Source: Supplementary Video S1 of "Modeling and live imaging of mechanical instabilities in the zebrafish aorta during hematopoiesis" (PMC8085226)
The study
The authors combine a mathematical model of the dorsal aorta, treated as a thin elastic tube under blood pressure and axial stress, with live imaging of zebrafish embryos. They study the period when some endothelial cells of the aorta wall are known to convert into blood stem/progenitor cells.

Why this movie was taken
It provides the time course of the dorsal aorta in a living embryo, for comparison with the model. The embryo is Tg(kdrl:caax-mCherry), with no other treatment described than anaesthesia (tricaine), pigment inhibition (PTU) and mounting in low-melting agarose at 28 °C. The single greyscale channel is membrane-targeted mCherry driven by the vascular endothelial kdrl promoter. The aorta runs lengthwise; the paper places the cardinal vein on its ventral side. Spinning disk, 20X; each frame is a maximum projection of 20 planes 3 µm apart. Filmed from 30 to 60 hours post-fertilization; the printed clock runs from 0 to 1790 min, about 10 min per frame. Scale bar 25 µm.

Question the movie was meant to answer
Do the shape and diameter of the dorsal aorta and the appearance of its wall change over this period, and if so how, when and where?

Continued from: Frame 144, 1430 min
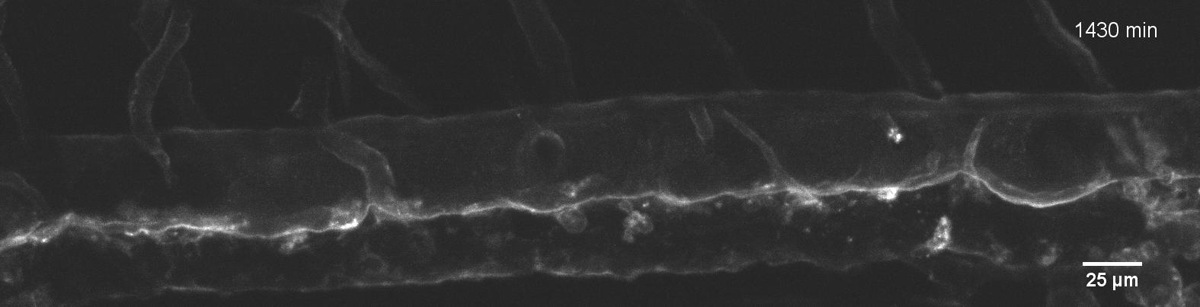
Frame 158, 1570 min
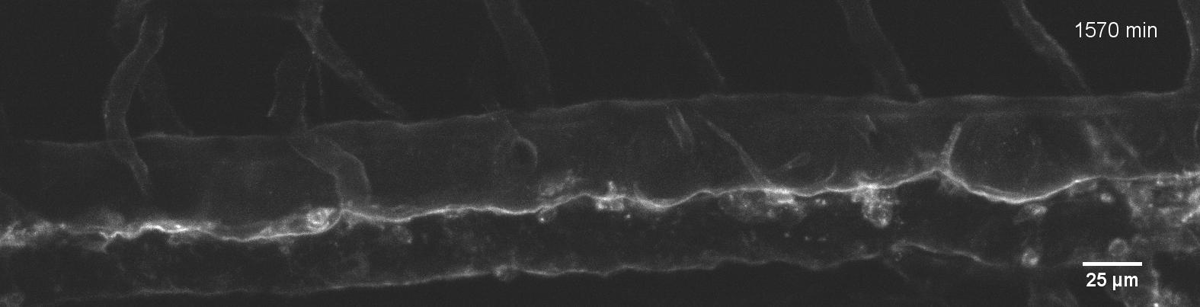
The cell that had settled on the lower membrane climbs back to the aortic floor, so its loss of aortic contact was not lasting departure. It flattens there by 1450 min, raises a spike toward the aorta at 1480 min, compacts, then stretches about 27 µm up to the growing floor spot at 1550 min. By 1570 min its lower end has let go, and a granular body about 17 µm tall hangs from that spot. Repeated probing, attachment and rear retraction show an active migratory cell, which weakens fragmentation and favours a macrophage carrying labelled membrane or a progenitor moving between vessels. The floor spot, now spread and granular, may be the cell or debris it contacts.

In the middle stretch, the dangling body shrinks away without traceable release, while a bright cluster forms on the floor nearby. Beside the upstream junction, a cell on the luminal side of the floor line rounds up, visible as an outline about 10-12 µm wide by 1460 min and sharper at 1550 min. The aorta's span falls a little further, to about 39-40 µm.

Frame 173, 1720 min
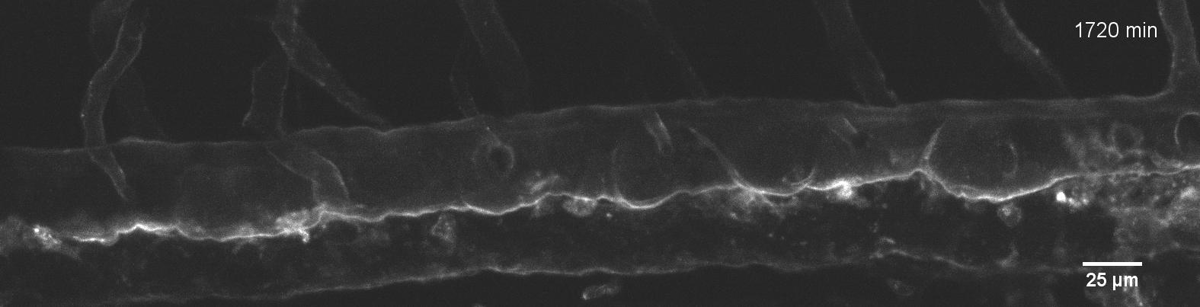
The aorta is now clearly narrowing: the span from floor to roof falls from about 39-40 to 37 µm in these 150 minutes, in every stretch, while the vein beneath does not shrink and the floor grows more scalloped. Zebrafish aortas are known to lose diameter between 48 and 72 hpf as their endothelial cells elongate along the flow (PMC11392406), which could explain this, though cell outlines are not resolved here.

The migratory cell beneath the aorta pulls itself back against the floor and stops ranging between the vessels. Its granular body draws up by 1600 min and lies almost flat by 1640 min. It, or the floor spot it had joined, then contracts into a bright body about 10 µm wide at 1700 min and 8 µm at 1720 min. Contact, engulfment of debris or fusion of outlines in projection are all possible; re-entry into the wall is not shown.

The rounded cell beside the upstream junction contracts to a small, very bright body at 1580 min, then spreads by 1610-1630 min into a ragged patch with ventral spurs, so it was another temporary shape. The middle cluster disperses. Under the arc beyond the far stalk, a rounded cell hangs close beneath the floor without leaving.

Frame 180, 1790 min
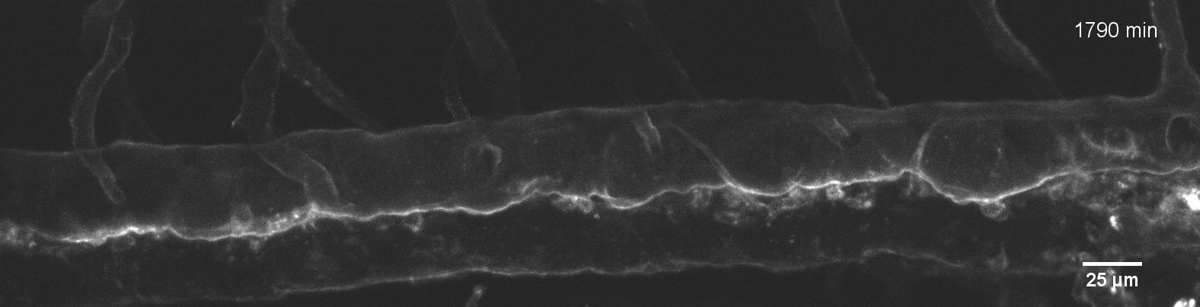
The aorta ends this period still narrowing slowly, with an active ventral side: its roof stays smooth, its floor is at its most scalloped, and the span between them is down to about 34-36 µm.

Just upstream of the far stalk, the migratory cell slides out again. The compact bright floor body dims from 1730 min as a granular body spreads beneath it, hangs largely clear of the floor at 1750-1760 min and lies close under it at 1790 min, so its stay against the wall was temporary.

A very bright body travels along the floor's underside from the far end toward the stalk, roughly 35 µm between 1720 and 1750 min, passing the rounded cell under the arc; it is gone at 1760 min. About 1 µm per minute is crawling speed, far too slow for free flow, so this is probably a migrating cell, perhaps a macrophage. Just afterwards the rounded cell, hanging free-looking until 1750 min, presses flat against the floor; a link between the two is a guess.

The ragged patch at the upstream junction flattens and becomes granular. Rounded outlines about 10-12 µm wide gather at the far end beside the net-like tissue. They could be progenitors held in the subaortic space, but none was seen leaving the floor here.

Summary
The dorsal aorta is an endothelial tube that must carry pulsing blood while its floor remodels. Pressure pushes its wall outward, axial tension stretches it, and some floor cells can become haematopoietic. Membrane mCherry first shows an uneven tube, about 22 µm across to its outermost roof line. It widens steadily, fastest in the first 380 min, to a plateau of about 43-44 µm near 1000-1100 min (about 48 hpf), then narrows to about 35 µm by 1790 min. The vein beneath keeps a nearly constant depth throughout.

Floor cells repeatedly compact, bow ventrally and flatten again. The floor is nearly straight at first, is drawn into a peak at the far stalk by 800 min, shows peaks at two vessel junctions by 1100 min and is most scalloped at the end, while the roof stays smooth. Some cells do leave: one lobed body drops from the floor at 540 min and reaches the lower venous wall by 710-730 min, and a smooth rounded cell separates at about 1010-1050 min and settles there by 1100 min. Another crosses by 1430 min and returns by 1570 min. Haematopoietic emergence is likely for some of these, but no marker confirms it.

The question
The movie answers yes for shape, calibre and wall. The span is about 22 µm at 0 min, 28 µm at 180, 36 µm at 380, 40 µm at 720, 43-44 µm at 1100, 42 µm at 1280, 39-40 µm at 1570 and 34-36 µm at 1790 min. All stretches rise and fall together, so late narrowing is about 20%, not a local effect of floor peaks. A brighter inner roof line, about 15-18 µm from the floor at 0 min, gives smaller values but the same early widening. Wall change is ventral: straight at 0-380 min, lined by rounded cells at 720 min, arched at 1100-1280 min and undulating at 1790 min. The imaged tissue also lengthens along the axis by roughly 8-9% up to about 1100 min and hardly at all afterwards. Absolute widths depend on projection, and the movie shows neither pressure, stress nor cell fate.

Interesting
First, the floor keeps becoming more wavy after axial lengthening has stopped and while the tube narrows. I am confident of the timing, less of the cause. The first peaks sit at vessel junctions, so attachments may set where the wall arches, but later ones lack an obvious junction, which fits buckling under changing stress. Late narrowing also agrees with the known loss of aortic diameter from 48 to 72 hpf, attributed to endothelial elongation (PMC11392406). Laser-cutting a stalk and watching whether its peak relaxes, with junctions labelled to follow cell length, would separate these.

Second, cells leave the floor in two styles. One is smooth and rounded and moves away once (960-1100 min); others are ragged, granular and probing, and one returns to the floor (1330-1570 min). Motility is convincing, identity is not. Emerging progenitors do crawl beneath the aorta (PMC6105311), and macrophages can take up labelled progenitor membrane (PMC9524573). Macrophage and runx1 or cd41 reporters, with photoconversion of floor cells, would distinguish them.

Third, many floor cells round up and flatten again, so early shape change may be reversible probing before commitment. Confidence is moderate, because overlap and rotation can mimic it. Fast three-dimensional imaging of single labelled cells with a myosin reporter, comparing runx1-deficient embryos, would test this.

